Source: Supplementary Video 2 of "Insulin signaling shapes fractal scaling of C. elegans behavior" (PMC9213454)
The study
The authors culture single C. elegans in a microfluidic device for 3 days, film their swimming, and analyse the timing of active and inactive states in wild-type animals, with or without nutrients, and in fed insulin-signalling mutants.

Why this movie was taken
It is the example recording of fed daf-2 (e1370) mutants, which carry a temperature-sensitive mutation in the insulin-like receptor gene. Animals were put in the device as young adults, at 25 °C, with E. coli OP50 flowing through. Upper panel: 50 numbered chambers; green marks pixels where an animal moved since the previous frame (not fluorescence). Red box: animal 27. Lower panel: animal 27's activity (green line, number of green pixels), its state (blue line, high = active, low = inactive; stated threshold 12 pixels/frame) and the current time (vertical dashed line; axis apparently in seconds). Recorded at 20 frames per second; the printed clock covers about 1 min of day 1. Many file frames are repeats. No scale bar.

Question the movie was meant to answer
How do fed daf-2 animals move, pause and hold their posture over time?

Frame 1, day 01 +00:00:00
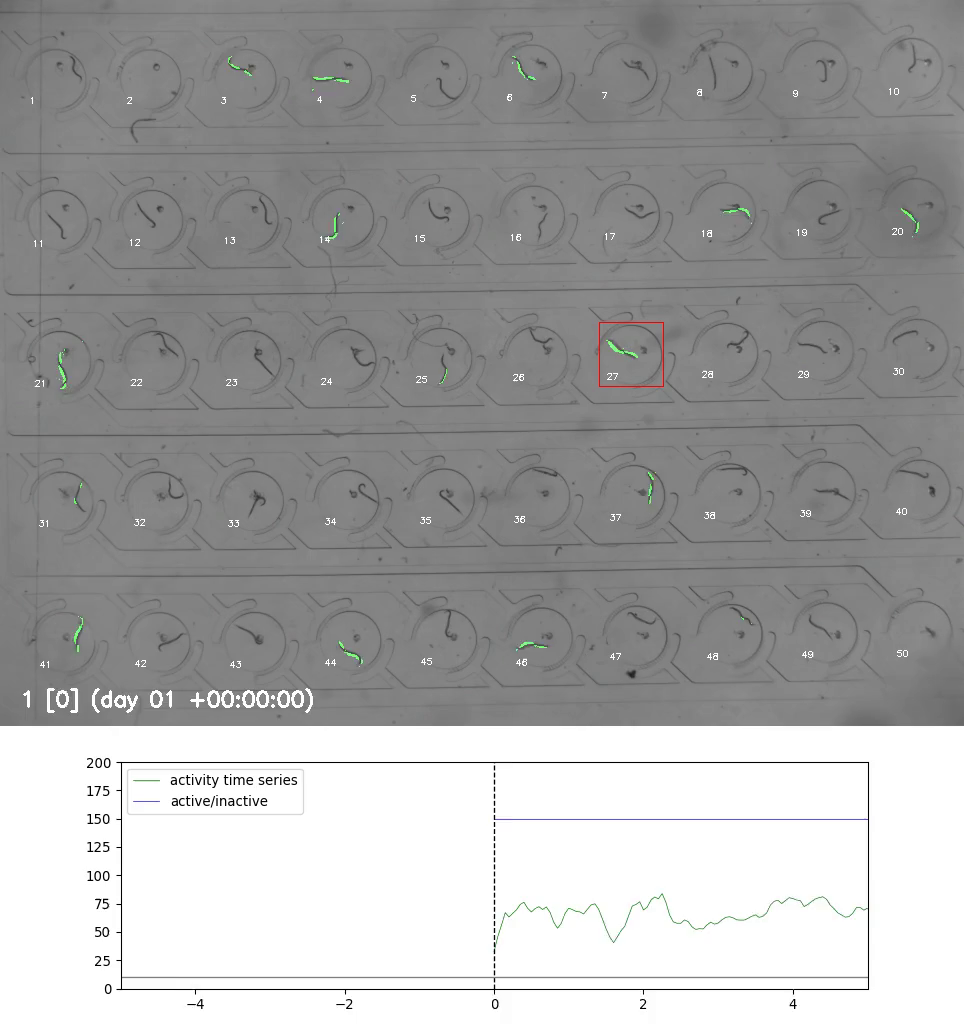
Nearly every chamber confines one young adult daf-2 worm, which swims by alternately contracting dorsal and ventral body-wall muscles; chambers 2 and 50 hold no clear worm. From other work, cholinergic motor neurons excite the muscle on one side while GABAergic neurons relax the other, and stretch feedback helps carry the bend along the body. Above this circuit, command interneurons, neuromodulators and sleep-promoting neurons decide whether the worm moves at all. DAF-2, the insulin-like receptor, links nutrition to that control: its signalling through PI3K and AKT keeps the transcription factor DAF-16/FOXO out of the nucleus (PMC1609106). At 25 °C the e1370 receptor signals weakly, so these worms probably sense food around them while their insulin pathway reports scarcity. The recording asks how that mismatch shapes bouts of swimming and rest.

The population is already split: about 15 worms show movement, while most show none despite sharing the same food and temperature, so activity is set individually. Many still worms hold hooks or curves rather than lying straight, which suggests retained muscle tone or passive stiffness; one frame cannot separate a pause from lasting quiescence. Animal 27 is swimming, with change along most of its body, and its plotted activity stays at roughly 40–85 pixels for the next five seconds, well above threshold.

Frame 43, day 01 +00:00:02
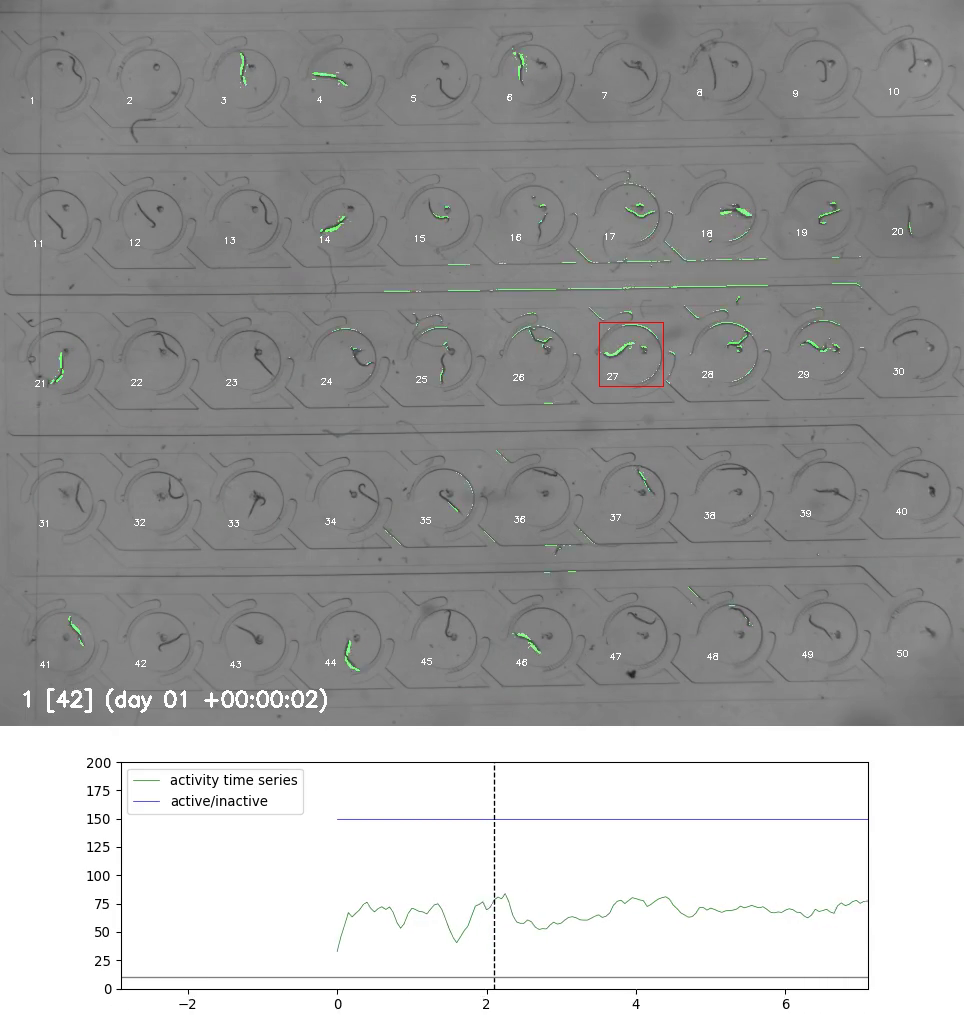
The split between swimming and still worms largely persists for two seconds, so these are behavioural states that outlast single body bends. About a dozen worms keep swimming: animal 44 repeatedly rebends between sampled moments less than half a second apart, as expected if its motor circuit keeps alternating dorsal and ventral contraction. Animal 27 also reshapes its whole body, and its activity dips to about 40 pixels near 1.6 s before recovering, never nearing threshold. Such dips probably reflect slower or smaller bends within a bout. Weak insulin signalling therefore does not by itself abolish vigorous swimming.

Worm 29 is the clearest animal to change state: it lies still in an extended posture at first, then from about 1.5 s it moves along its body and begins to bend, so swimming drive can engage in one animal while its neighbours rest. Most other worms, such as 5, 9 and 34, keep the same curves and hooks, though two seconds cannot separate a pause from quiescence. Animal 31 has gone still after its initial movement. The marks newly appearing on worms such as 17, 19 and 28 are not evidence of awakening, because chamber walls are marked too and those postures barely change.

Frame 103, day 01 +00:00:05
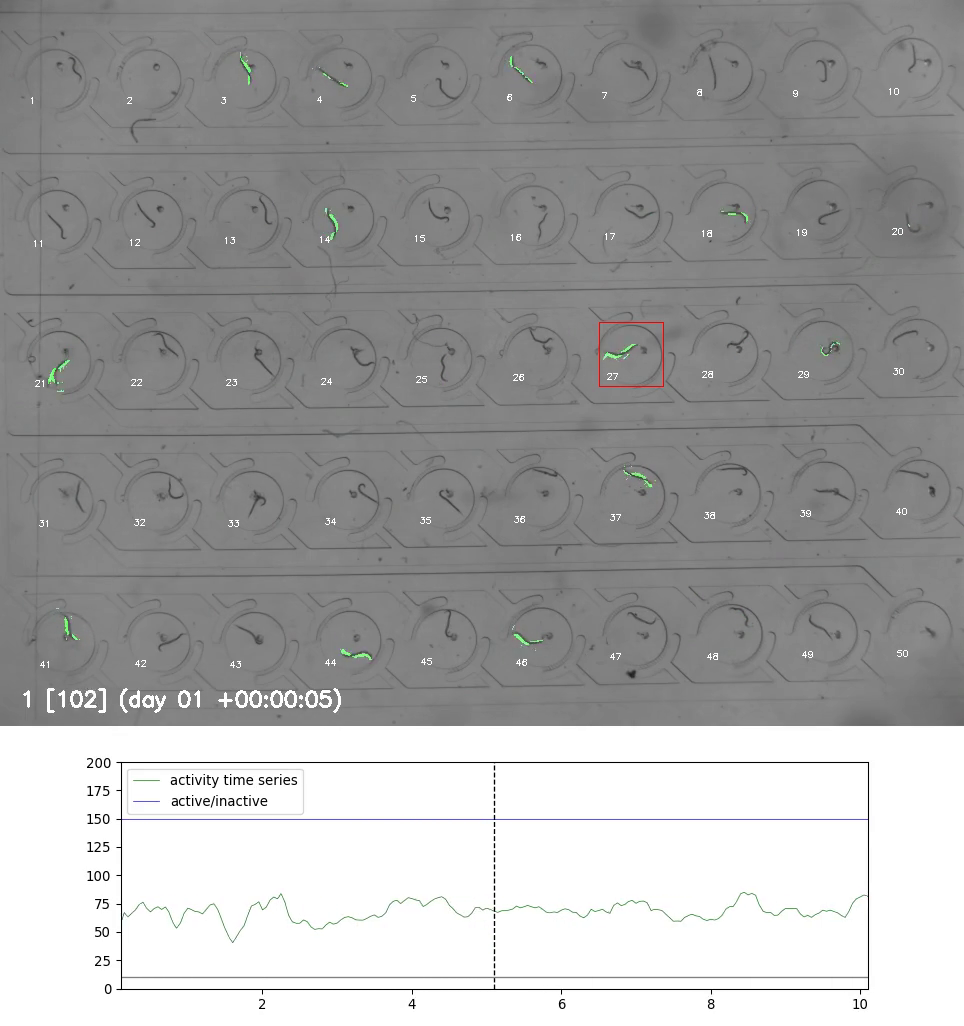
Several daf-2 worms start, stop or restart swimming within these three seconds, so the active and resting states can switch quickly even though most worms keep the state they had. Worm 29, which began to bend about 1.5 s in, swims with deep bends from about 3 s and by 5 s has wound into a tight coil. Worm 20 goes the other way: it swims until about 4.7 s, then holds a hook without detectable movement. Worm 4 falls still for half a second near 3.6–4.1 s in a nearly straight slant and then resumes. Command drive is probably being withdrawn and restored in each animal separately, and at different points of the bend.

Worm 44 swings from lying steeply to lying across its chamber while passing through C-shaped and shallower bends, so its motor circuit is also turning it, probably through uneven dorsal and ventral bending. Animal 27 dips to about 52 pixels near 2.7 s, then holds roughly 60–80, more evenly than before, and the plot shows its bout lasting to at least 10 s. Sustained drive from its command circuit is the likely cause.

Worms 17, 19 and 28 have lost their marks without changing posture, confirming they never woke. Resting worms such as 5, 9 and 34 hold their curves, so rest here does not mean straightening.

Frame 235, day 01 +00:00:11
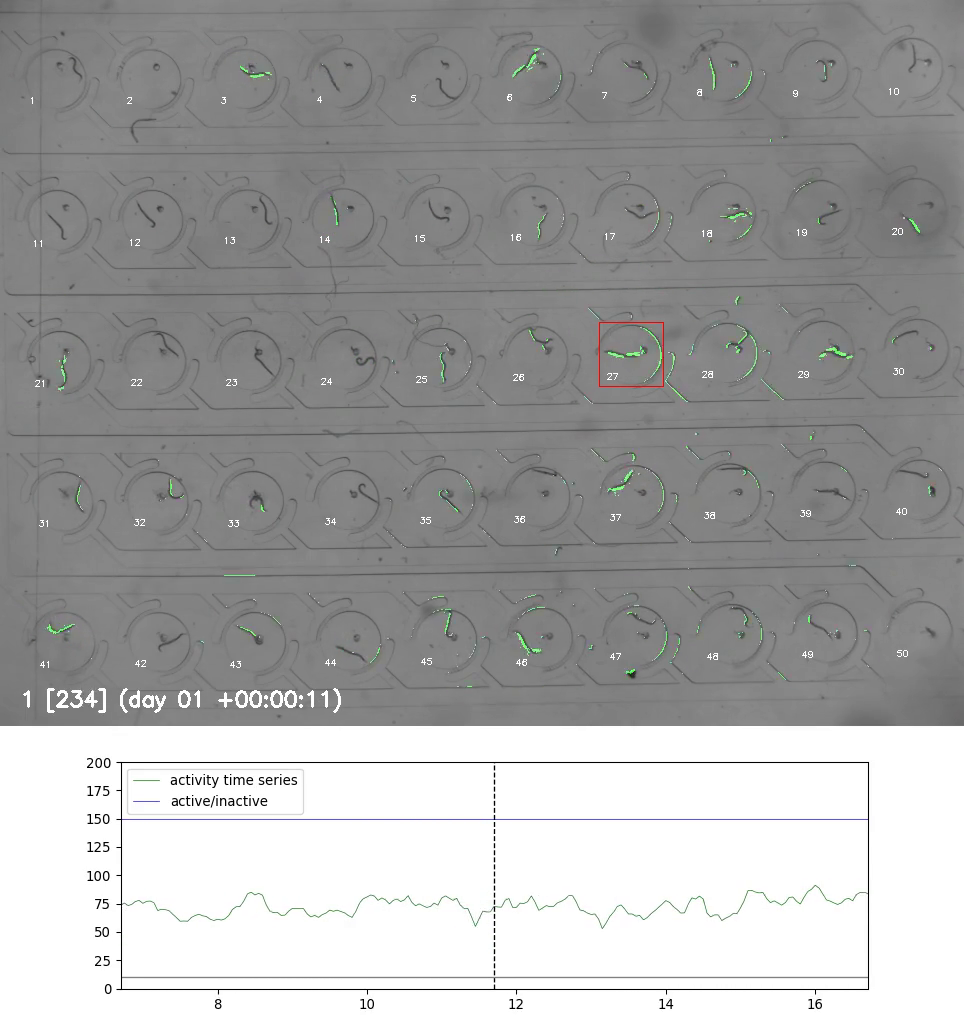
Swimming in several daf-2 worms now breaks into short bouts and pauses. Worm 4 alternates about a second of swimming with stillness, at about 5.3–6.3, 7.1–7.5 and again from 11.2 s. Worm 3 curls into a hook, holds it nearly motionless near 7 s and again near 9 s, and each time uncurls and swims on. Worm 44 is motionless in a C near 7 s, swims again near 8 s, then by 9 s moves only at one end before holding a shallow bend through 11 s. Worm 46 falls still first in a hook and later almost straight, resuming within about 0.2 s, so these may be slow bend reversals. Pauses held in a bend resemble the brief 'posing' described in wild-type worms in this kind of device (PMC7478975), and the different shapes suggest that motor drive can stop at different points of the bending cycle.

Worms 20 and 29 keep swimming, so their earlier hook and coil did not begin lasting rest. Two quiet worms change shape without swimming: 24 redraws its curve into an S between about 6 and 11 s, and 33 begins to curl one end near 9.5 s. Slow local muscle contraction can therefore proceed during rest.

Animal 27's bout continues at about 55–85 pixels, with no approach to threshold. Walls and debris are marked at 11 s, so the marks on resting worms such as 8 and 45, whose postures are unchanged, do not show awakening.

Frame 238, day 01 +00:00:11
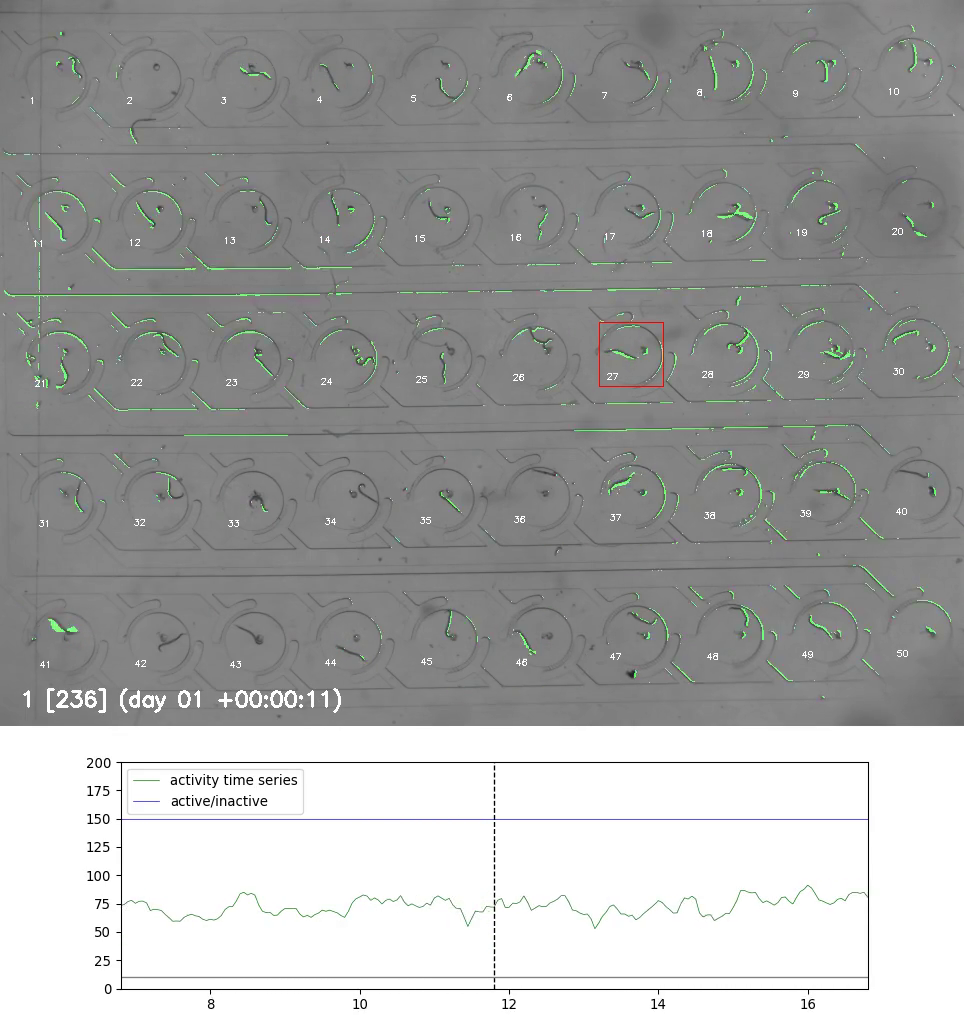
Over this tenth of a second, no resting worm visibly wakes. Worms 11, 12, 22, 23 and 24 become marked almost all at once, but each keeps its bend, and the fixed walls light up with them, so a slight shift of the whole image explains the marks better than a shared arousal signal. Their held postures still fit quiescence with the motor circuit's drive withdrawn.

The swimmers do change. Worm 41 sweeps much of its body sideways, leaving broad patches rather than a thin outline, and worm 6 deepens its bend into an arch. Worm 29 draws its extended body into a more compact bend, as expected if muscle on one side is contracting while the other relaxes.

Animal 27 stays in the same bout: its activity is about 70–80 pixels now, and the plot shows it ranging from about 53 to 90 through nearly 17 s. This extends the evidence that weak insulin signalling can coexist with sustained swimming.

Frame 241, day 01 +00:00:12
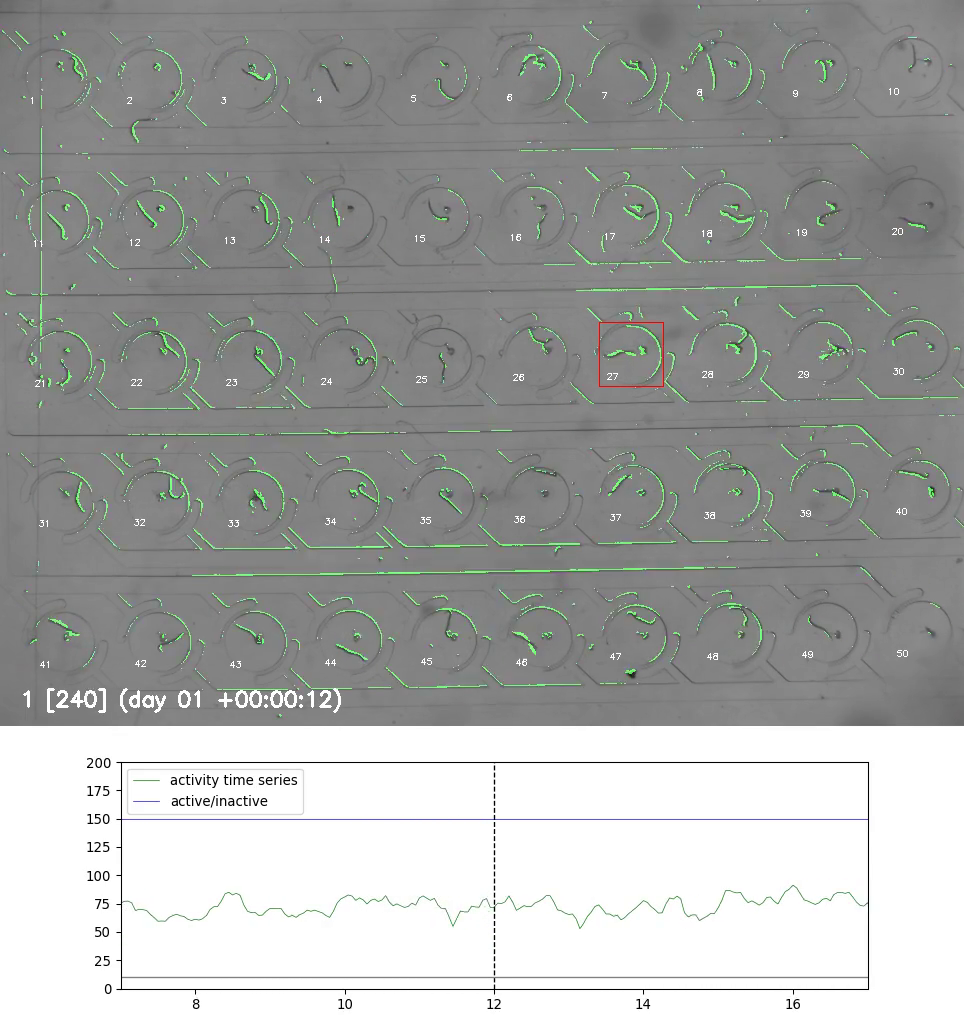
The swimmers pass through part of a single bend in this 0.2 s, while the resting worms keep their postures. Worm 29 folds into a compact arc and then opens into a more irregular shape, worm 41's broad sweep gives way to a thinner, extended form, and worm 20 levels from a slant. In other work, wild-type worms in bulk fluid complete about 1.5 bend cycles per second (PMC2430527), so changes this fast fit rapid alternation of dorsal and ventral muscle contraction.

Worms 23, 34, 35 and 43 hold their lines and hooks. Their new marks appear along with marks on the walls of empty chamber 2, so image shift explains them better than waking.

Animal 27 changes from a slanted line to a flatter, slightly wavy one, so it really is moving. Its activity stays near 75 pixels even as the chamber wall around it becomes heavily marked, so the plotted value follows the worm rather than the wall and can be read as its swimming vigour.

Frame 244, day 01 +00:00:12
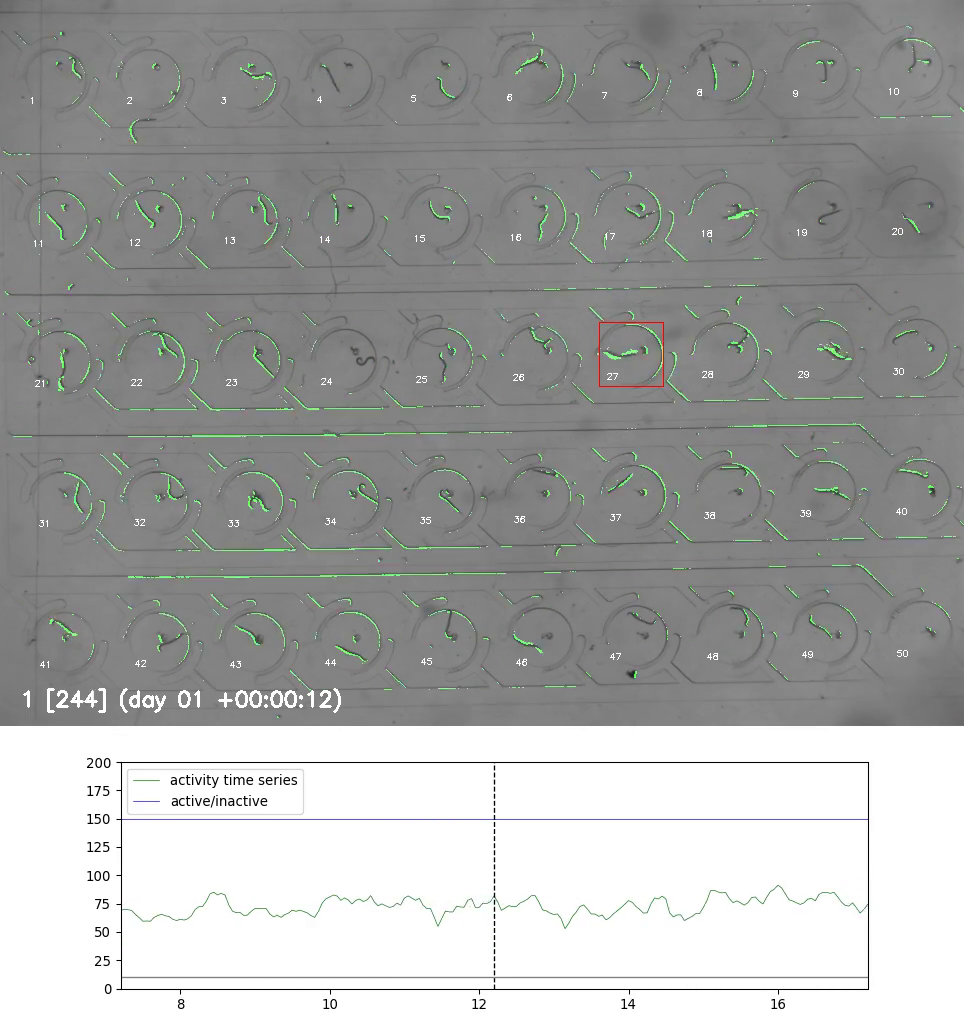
The swimmers go through part of a bend in these 0.2 s, and no resting worm visibly wakes. Worm 20 turns from nearly level to a clear slant, worm 6 opens its arch into a straighter diagonal, and worm 18 flattens a deep curve before taking an irregular shape. Reshaping this quickly probably reflects motor drive passing between dorsal and ventral muscle while stretch feedback helps carry the bend along the body.

Worms 24 and 47 lose their marks and worm 49 gains some, but all three keep their curves, so their motor state appears unchanged.

Animal 27 turns its wavy line into a shallow curve, then a longer, gently bent form, staying in its bout at about 73–82 pixels. The marks on its chamber wall nearly vanish midway and return without a matching fall or rise in the trace, so this steady activity comes from the worm's own bending.

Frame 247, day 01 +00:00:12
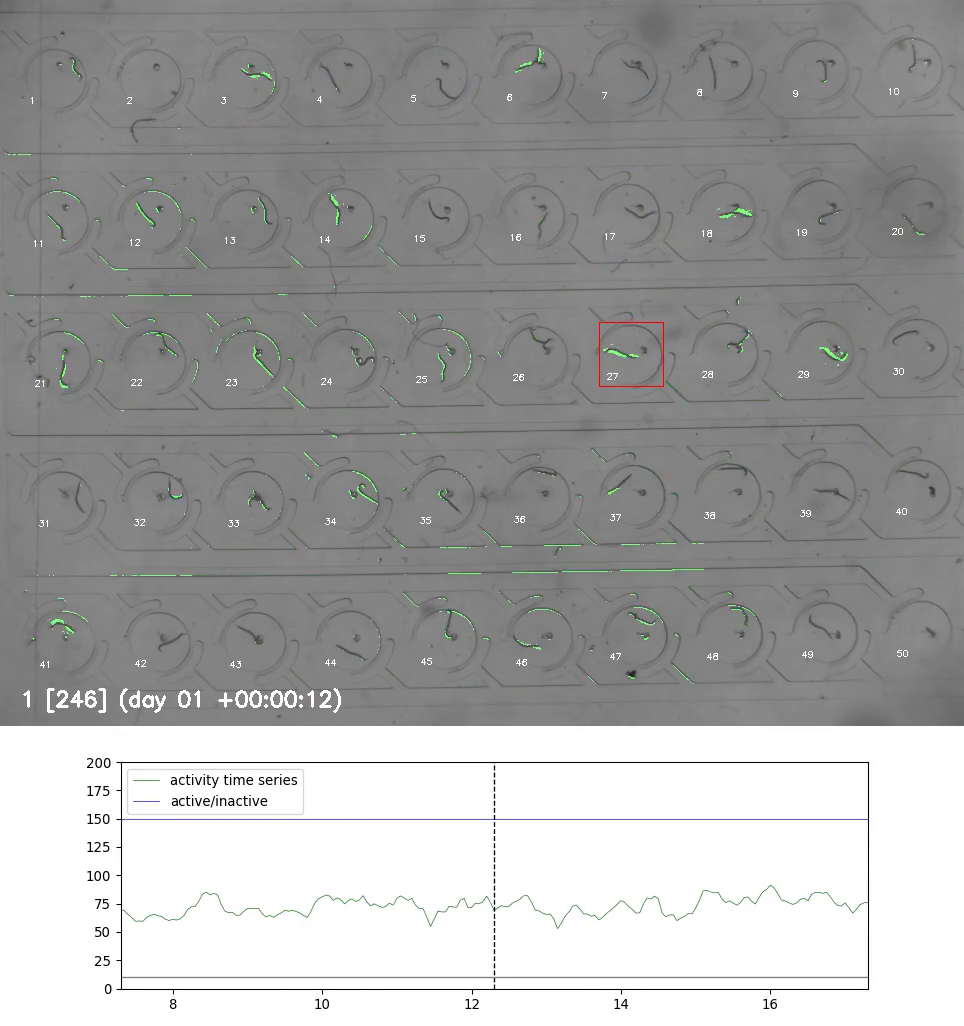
The active worms keep bending through this 0.1 s while the resting worms hold still. Worm 29 draws an irregular shape into a compact crescent and worm 41 arches from a slanted, wavy line, probably as contraction shifts between dorsal and ventral muscle. Worm 20 moves mainly near one tip, either at a bend reversal or as motor drive fades.

Worms 5, 15, 17, 31 and 43 lose their marks along with the nearby walls but keep their postures, so they did not fall asleep just now; they were already resting. Worm 44 also holds its bend, and worm 4 stays still, so their pauses appear to be lasting beyond a single bend reversal.

Animal 27 tilts from a nearly level wave into a slant, and its activity falls from about 80 to 70 pixels. Fewer points along its body are moving at this moment, so the fall probably marks a slower part of the bend, and it remains far above threshold.

